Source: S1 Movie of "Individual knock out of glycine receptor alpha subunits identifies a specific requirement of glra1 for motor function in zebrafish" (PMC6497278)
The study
Glycine receptors are chloride channels that mediate inhibitory neurotransmission in the brain stem and spinal cord. The authors used CRISPR/Cas9 to knock out each of the five zebrafish alpha subunit genes (glra1, glra2, glra3, glra4a, glra4b) one by one, and examined the development and motor behaviour of the larvae.

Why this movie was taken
It is the control recording for a touch-evoked response test of the glra1 line; a companion movie shows a glra1-/- larva. The caption says the larva is a 7 days post-fertilization sibling (+/sib; the methods say +/+, so the exact sibling genotype is unsure). Larvae are in a small petri dish, filmed in transmitted light at 120 fps with a phone camera on an optical mount, for slow-motion viewing. There is no fluorescent marker; the green tint is not a label. It is a single panel with a round field of view; two larvae are in view at the start. No clock or scale bar is shown, and the playback speed is not stated.

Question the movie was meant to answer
How does a sibling larva move its body and tail when touched?

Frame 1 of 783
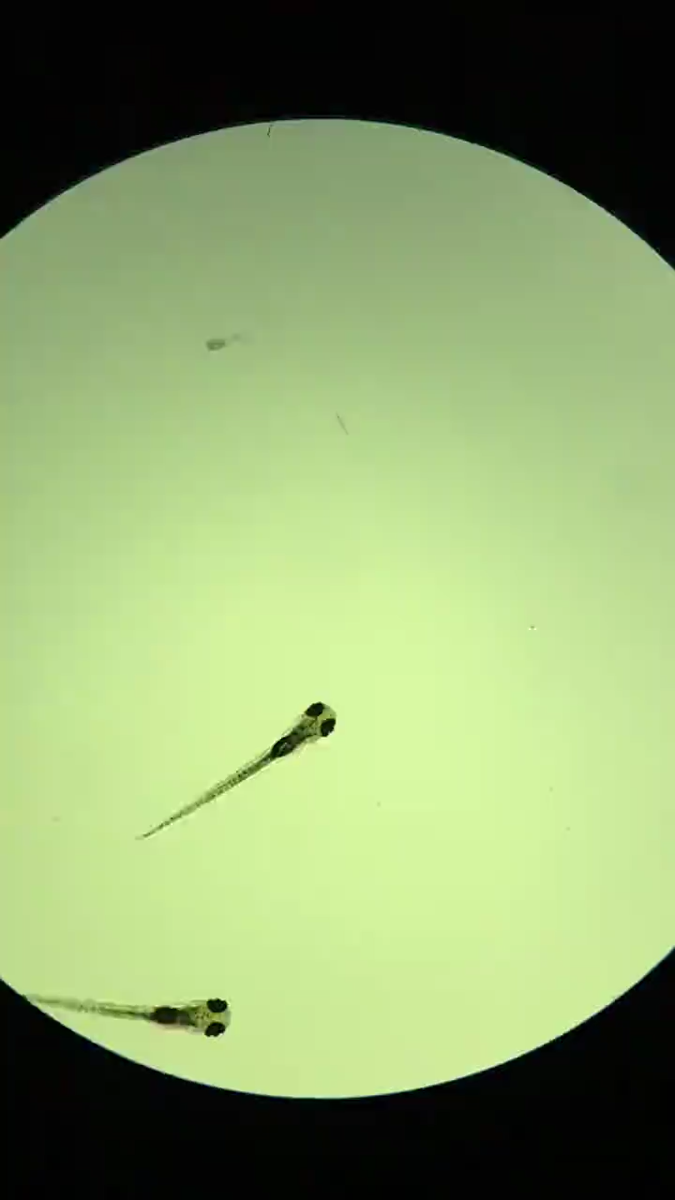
Two 7-day-old zebrafish larvae lie at rest, seen from above, with their motor system poised but not engaged. Each has a head with paired pigmented eyes, a dark oval behind it that is probably mostly the gas-filled swim bladder, and a long tapering tail whose segmented muscle blocks on left and right bend the body.

From other work, touch excites trigeminal neurons on the head or somatosensory neurons in the trunk. These drive hindbrain reticulospinal cells, including the Mauthner pair, which recruit motor neurons down one side of the spinal cord. At the same time, commissural interneurons cross the midline and release glycine; chloride entering through glycine receptors silences the opposite side. That inhibition lets one flank contract while the other relaxes, first as a deep C-bend, then as alternating swimming strokes. Without enough of it, both flanks can contract together, so the body shortens instead of bending. This sibling recording tests what the circuit does with at least one presumed working copy of glra1.

For now, the fully visible larva holds its trunk and tail almost straight, so neither flank is contracting more strongly than the other. The second larva, its tail tip cut off by the field edge, looks similarly straight. No touching probe is in view, so this is the pre-stimulus baseline.

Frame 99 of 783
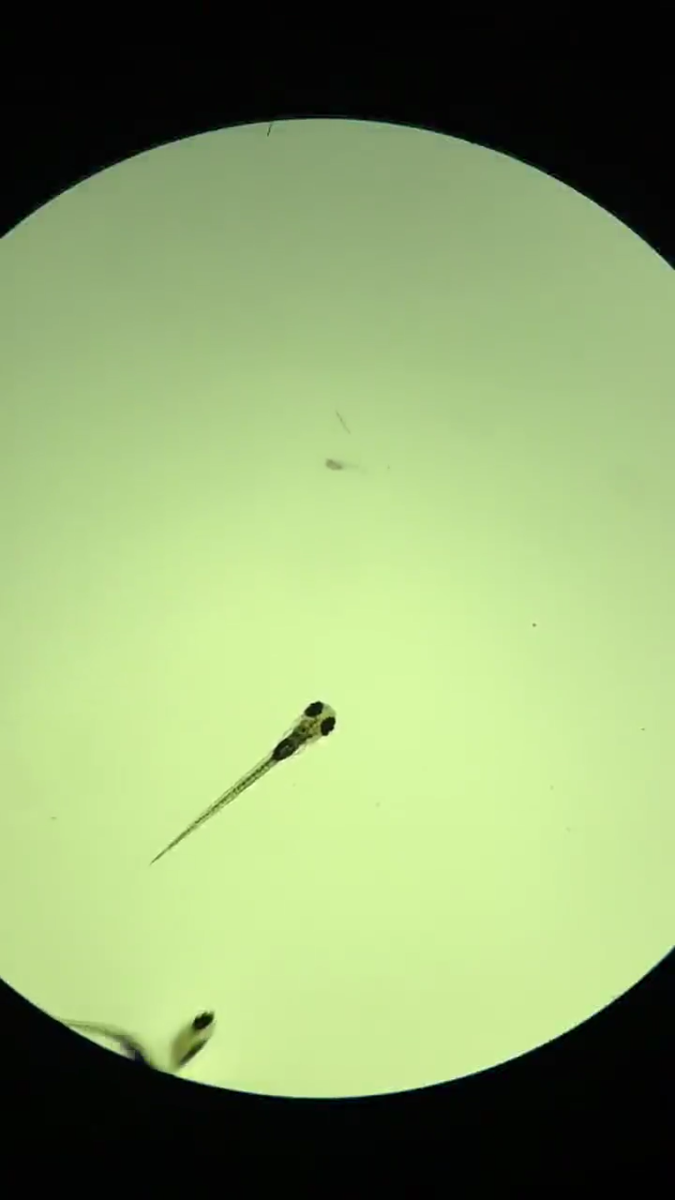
The larva near the field edge has been touched and folded, but the probe, rather than its own motor circuit, is probably doing most of the bending. It stays straight until a dark, blurred probe reaches the right side of its head, where trigeminal endings probably detect the contact. The probe then sweeps over the head and along the front trunk within a few frames and carries the trunk toward the larva's right. The head comes out beyond the probe, swung by roughly 55° to the left, so the left flank lies on the inside of the fold.

The probe sits at the fold, the fold follows its movement, and the head shows only one eye, as if rolled; all three fit a flexible body pushed out of shape. A left-flank contraction held by glycinergic inhibition of the right side would also put the left flank inside, so an active part cannot be excluded, but the fold is already steady for several frames, unlike a brief C-bend.

The other larva remains straight. Before contact, both tails pivoted left and right together, with no probe in view at first, so moving water probably carried them.

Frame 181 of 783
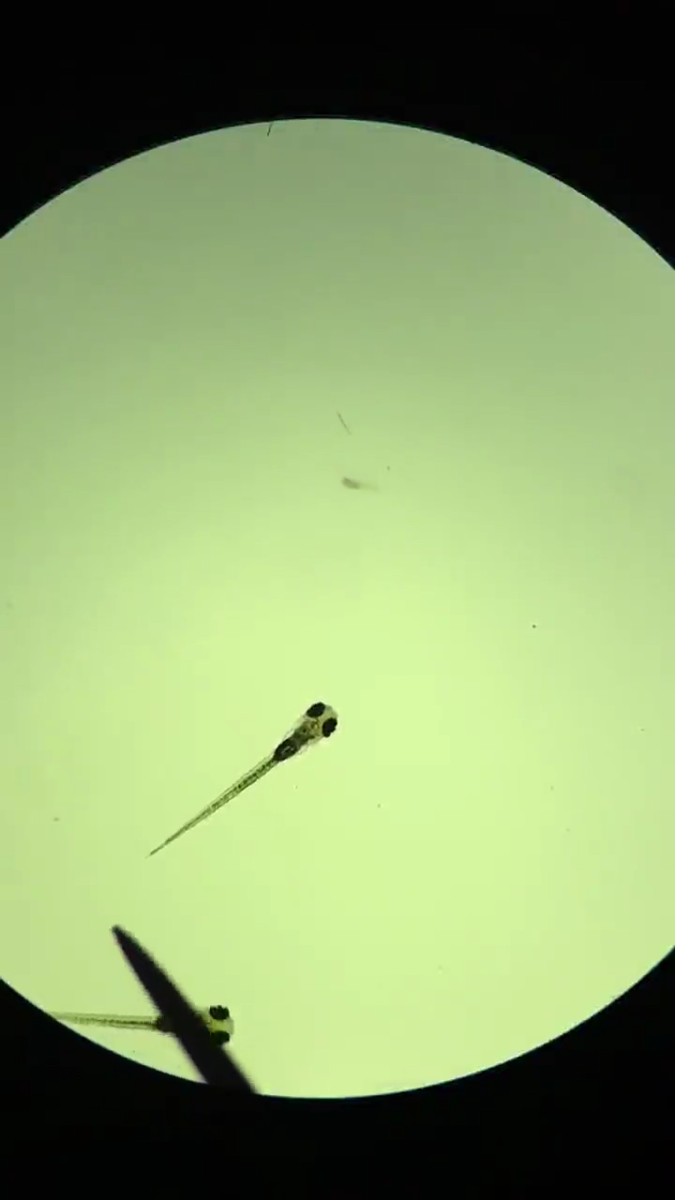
The touched larva returns to a straight, resting posture without swimming away, so contact has not led to a swim bout. The fold at the trunk persists for about 18 frames after the last note, with the probe still lying at the bend, then opens within roughly ten frames as the probe shifts; the head swings back in line with the tail and the second eye comes into view again.

A touch-evoked C-bend normally lasts only around ten milliseconds, so a fold held this long was probably largely the probe bending a flexible body, though the uncertain time base leaves some active contraction possible. Straightening could be elastic recoil, muscle activity or both, so it says little about glycinergic inhibition. No counterbend follows, as would be expected after an escape bend.

The probe now overlaps the trunk just behind the head, but it may lie above the larva rather than press on it. The neighbour stays straight, with only a slight passive-looking drift of its tail.

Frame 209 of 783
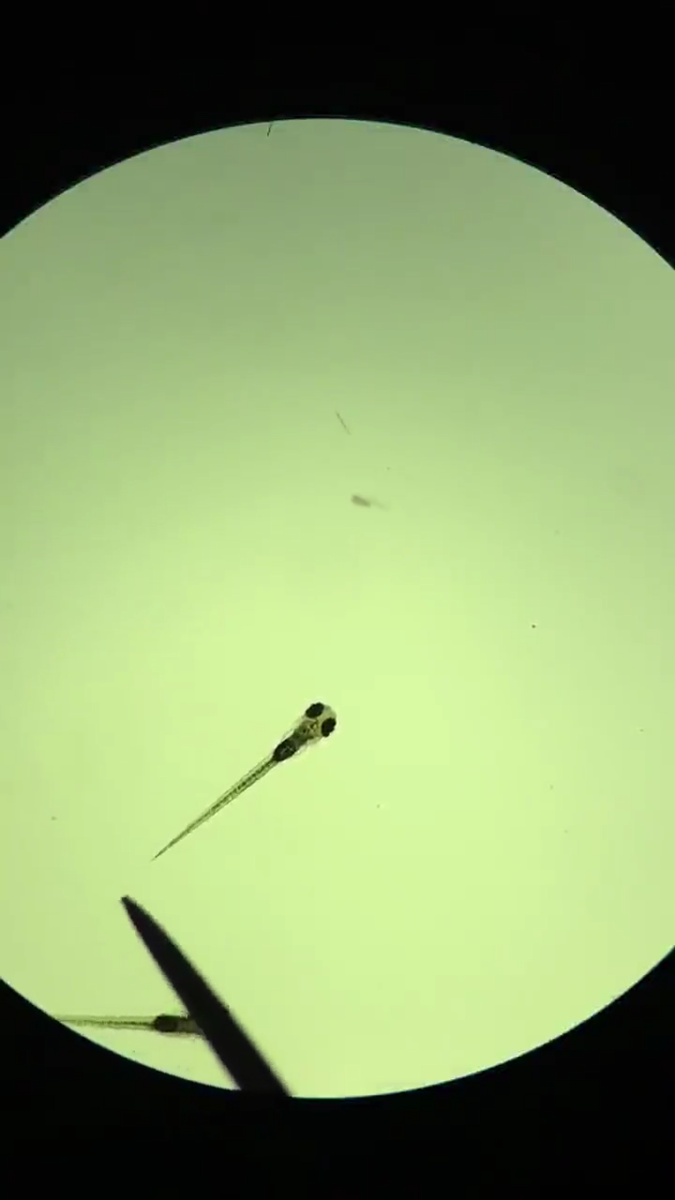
Both larvae stay at rest, so neither motor circuit has been driven past its threshold for a bend or swim. The probe tip is moving toward the tail of the centrally placed larva but a clear gap remains, so its somatosensory endings have probably not been touched. Posterior lateral-line hair cells along that tail could sense water pushed by the probe, but any such input produces no visible turn. The tail tip shifts only slightly and the trunk does not curve, which suggests passive drift.

The earlier-touched larva also stays straight while the probe's shaft sweeps across its trunk and head. This supports the shaft lying above it, though weak contact without a response cannot be excluded. Reticulospinal escapes normally begin within milliseconds to tens of milliseconds, so a late escape to the first contact is now less likely. With no bending, this interval does not test left-right glycinergic inhibition.

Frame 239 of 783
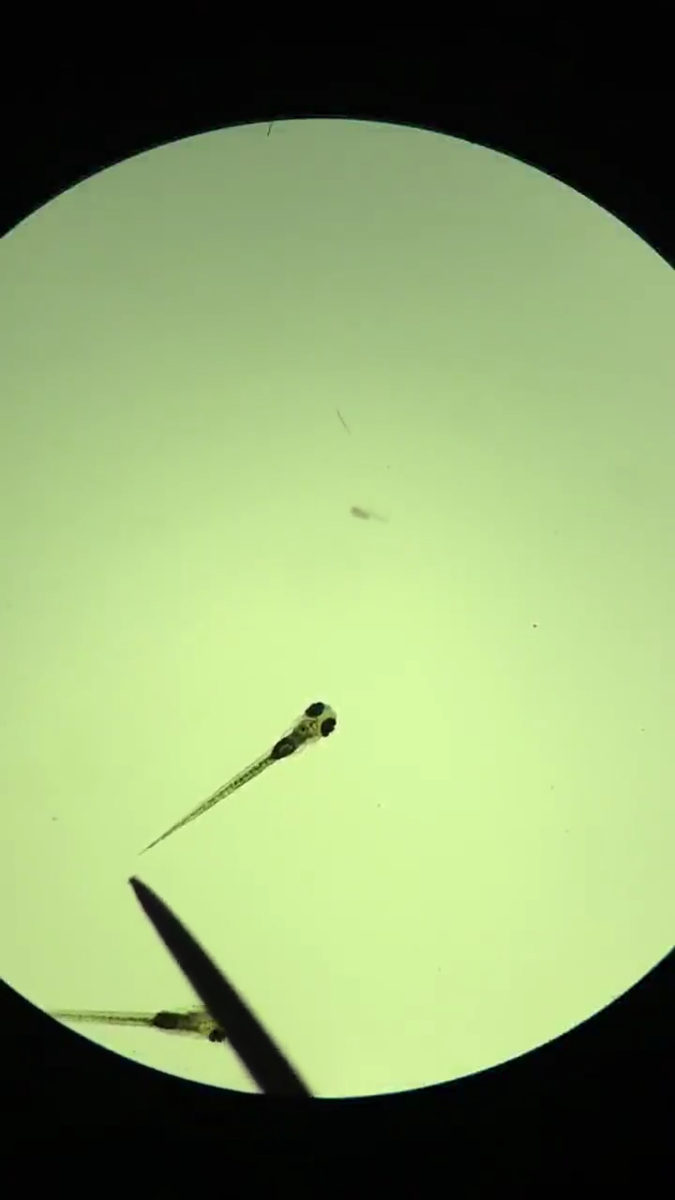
The central larva still holds its fire as the probe closes in on its tail, so its spinal circuit has not yet been recruited into a bend or swim. Its tail swings slowly toward its left, away from the approaching tip, while its head stays in place. The movement is gradual over the whole interval, with no clear C-bend or reversing stroke. The neighbour's tail pivots toward its own left over the same frames, as both tails also did together before any probe was in view. Slow movement of the dish water is therefore the likeliest cause, and the probe's approach need not be involved; a weak postural contraction is less likely. A visible gap remains at the tail tip, so somatosensory endings there have probably not been touched. Any flow signal from posterior lateral-line hair cells has not produced an escape.

The earlier-touched larva shows no bend either. As the shaft slides off part of its head, an eye comes back into view without the body being dragged along, further supporting the view that the shaft passes above it. Neither animal has yet tested left-right alternation.

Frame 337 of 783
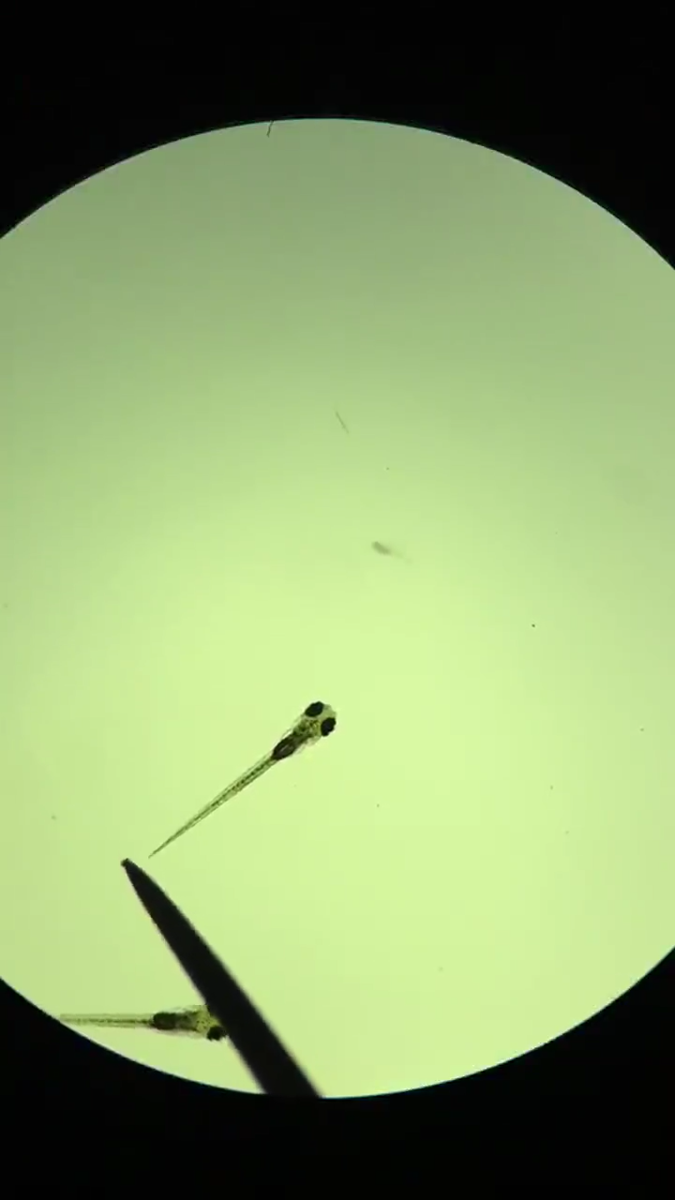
Both larvae remain at rest, and neither spinal circuit produces a C-bend or swim stroke even with the probe right beside the central larva's tail. Its tail keeps swinging slightly toward its left, then drifts back toward its right over dozens of frames, while the head stays in place and the trunk remains almost straight. A swimming stroke would normally reverse within tens of milliseconds and travel along the body as a wave of bending.

The neighbour's tail pivots the same way, left then right, at about the same times, and suspended material is also drifting. This strengthens the passive-flow reading over a postural contraction, because two independent motor systems are unlikely to act together so slowly.

The tip has moved past the end of the central larva's tail, leaving a narrow gap, so contact is not clearly visible. If lateral-line hair cells sense this flow, it has not triggered an escape. Glycinergic left-right alternation remains untested.

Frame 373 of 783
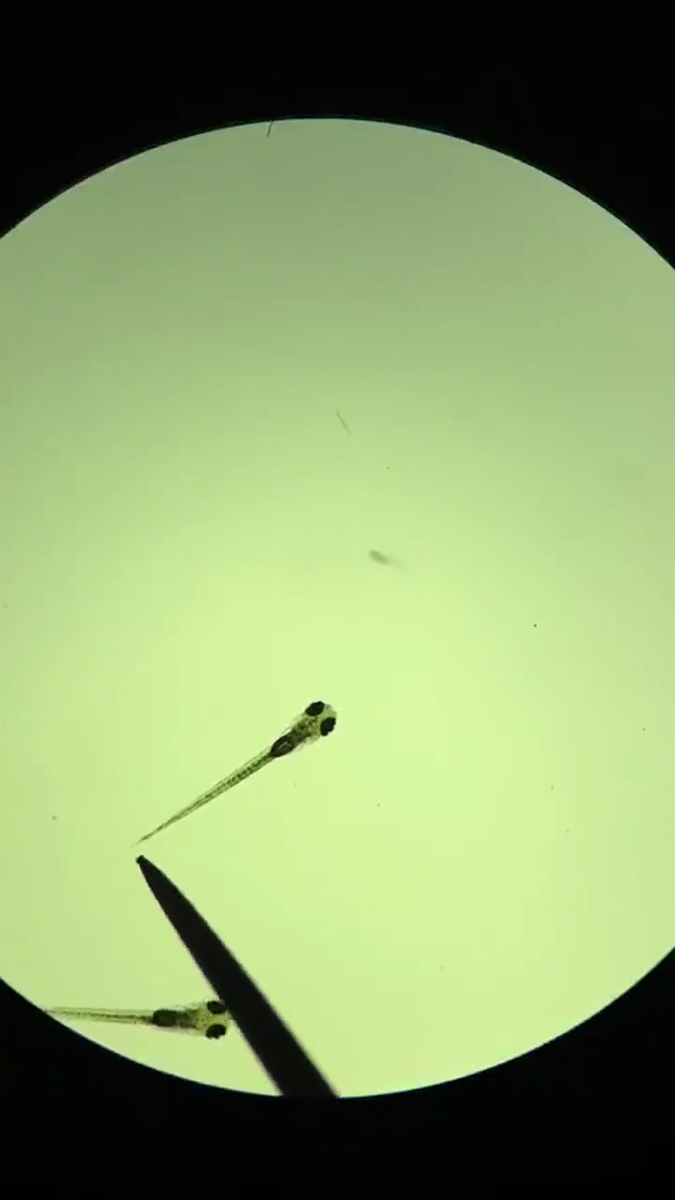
Neither larva has fired a motor response, so the central animal's spinal circuit is still waiting for an adequate stimulus. Its tail swings smoothly toward its left again while the head stays in place, with no C-bend and no reversing stroke. The swing continues while the probe tip first backs off slightly and then advances, so it does not look like a reaction timed to the approach.

The neighbour's tail pivots toward its own left over the same period, by a smaller amount. This repeats the shared drift seen before and again favours moving water over muscle contraction, although a weak postural tone in the central larva cannot be ruled out.

The tip now sits just beside the tail end, closer than before but still with a narrow gap, so the somatosensory endings there have probably not been deformed. The neighbour's second eye is uncovered as the shaft shifts, and its head is not dragged. Left-right alternation remains untested.

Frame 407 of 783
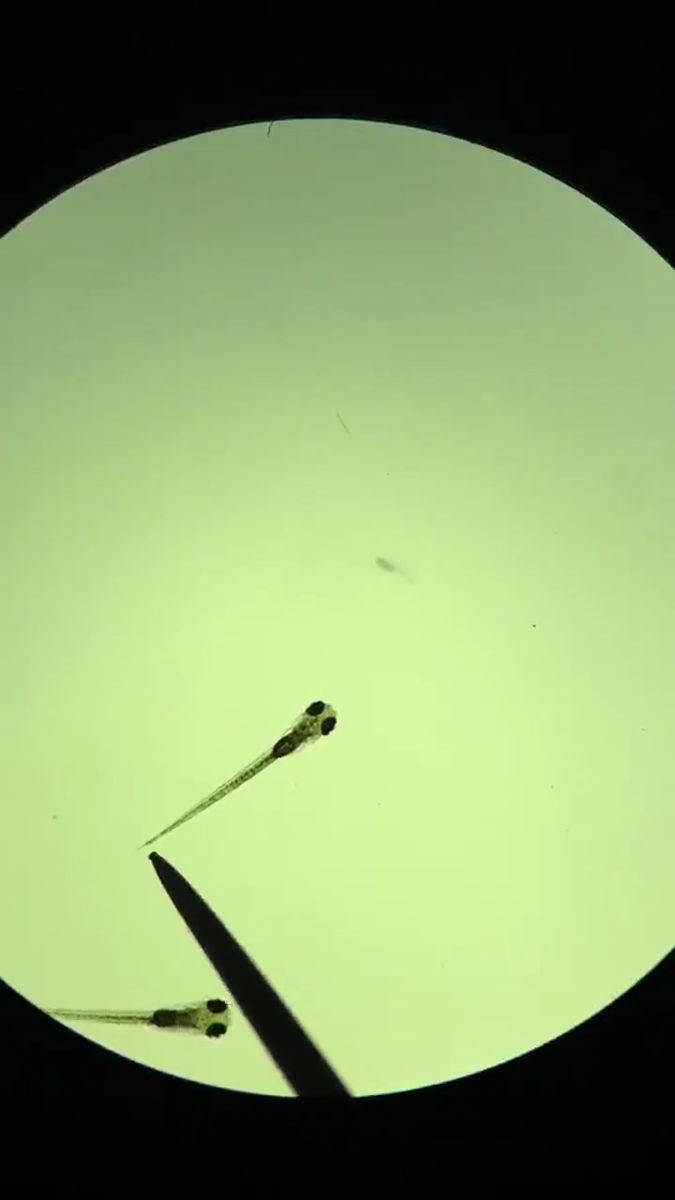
Neither larva has switched on its motor circuit, so this interval again shows a resting system rather than a touch response. The central larva keeps its head in place and its trunk straight while the probe tip backs away from the tail and then closes in again on the tail's right side. A narrow gap still seems to separate them, so the somatosensory endings in the tail skin have probably not been deformed.

The tail end drifts slightly back toward the larva's right, toward the probe. An escape would normally carry it away in a fast bend, so this is more likely passive. The neighbour's tail shifts slightly the same way, again favouring moving water.

The shaft has now cleared the neighbour's head, and that larva neither follows it nor startles. Repeated probe movement nearby has therefore not visibly driven either animal to escape, and left-right alternation remains untested.

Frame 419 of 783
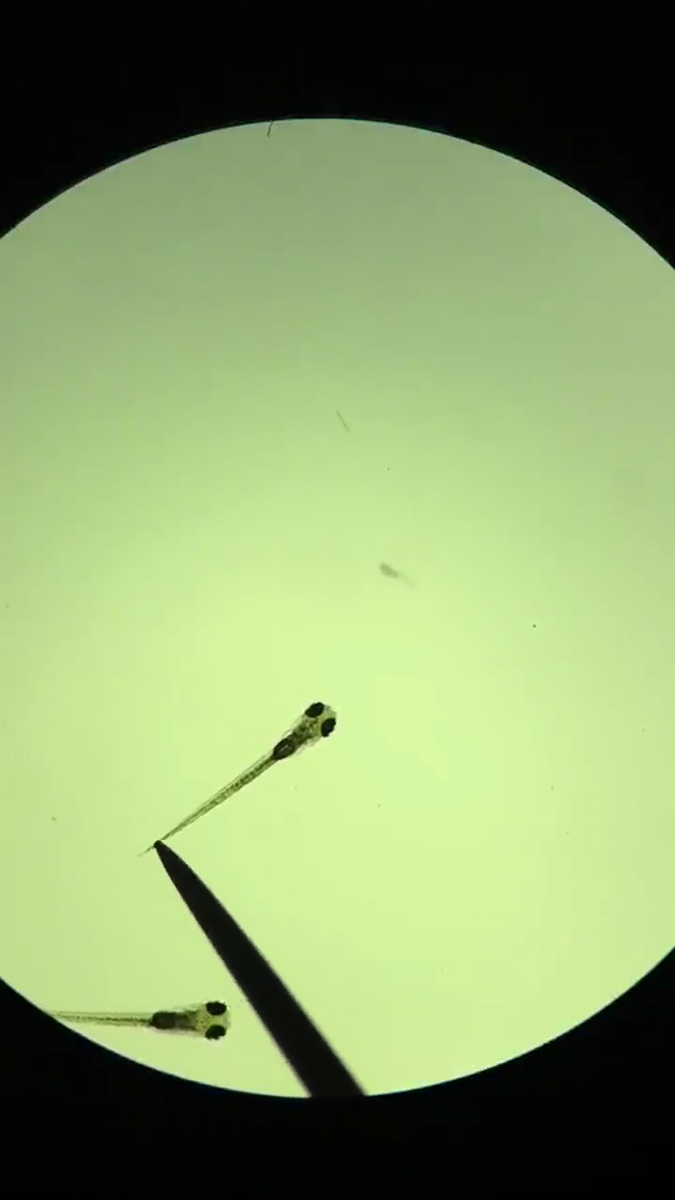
The central larva is probably now receiving its first tail touch, but its spinal circuit has not yet answered. The probe tip closes the gap from the tail's right side and, over the last few frames, overlaps the tail just ahead of its end, leaving the fin tip visible beyond it. Sensory endings in the tail skin, belonging to dorsal root ganglion neurons and any remaining Rohon-Beard cells at this age, could now be deformed.

The head and trunk stay put, with no C-bend. The tail is not clearly pushed leftward either, so the contact may be very light, or the probe may lie at a different depth.

If each frame is 1/120 s, the overlap has lasted only a few tens of milliseconds, so an escape could still be within its latency or the stimulus may be below threshold. The neighbour remains at rest. Left-right alternation is still untested.

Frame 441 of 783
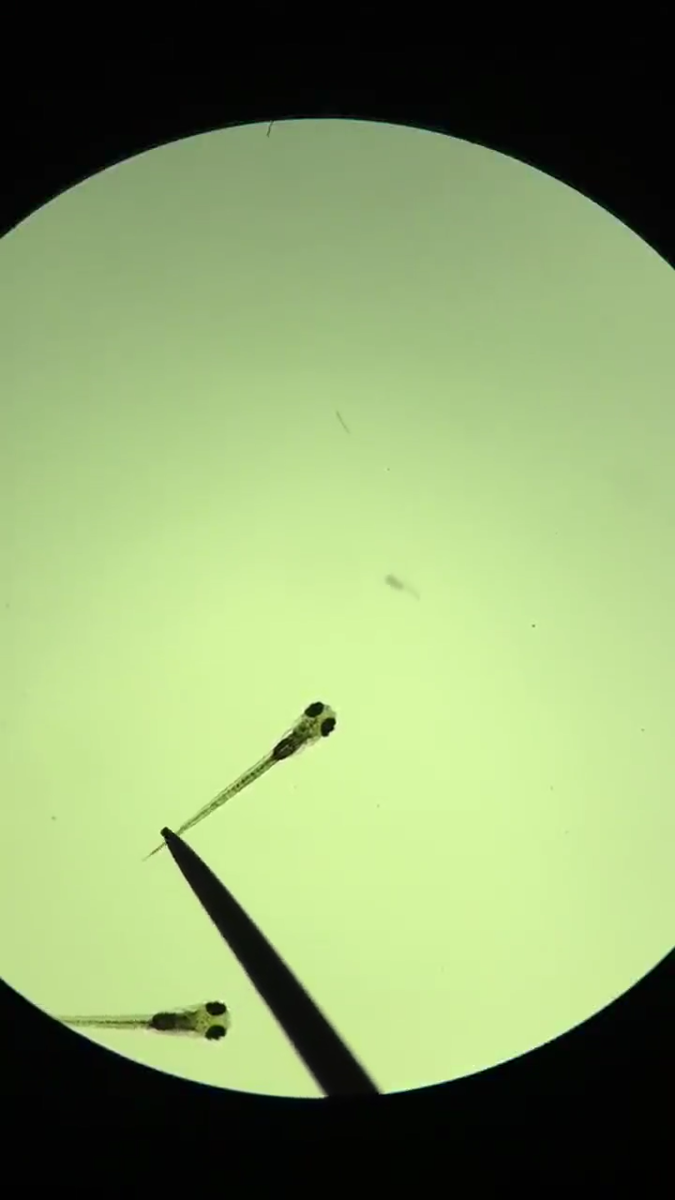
The central larva's escape circuit remains silent, and the overlap reported as a probable first tail touch now looks more like the probe passing above or below the tail. The tip has crossed the tail from its right side and projects slightly beyond its left edge, yet the tail is neither pushed left nor bent around it. Instead, the tail end drifts very slightly toward the larva's right, against the probe's direction of travel, while the head stays in place. The neighbour's tail drifts the same way, so moving water explains this better than contact.

These 22 frames span about 180 ms, or half that if each of the camera's 120 images per second fills two frames. A touch-evoked escape starts within about 25–30 ms in other work (PMC6449028), so on either time base a strong touch at first overlap should already have produced a C-bend. Most likely the skin's sensory endings have hardly been deformed; a light touch too weak to recruit the motor circuit is also possible.

The neighbour is still at rest. This silence says nothing about glycinergic inhibition, because neither flank has been driven to contract.

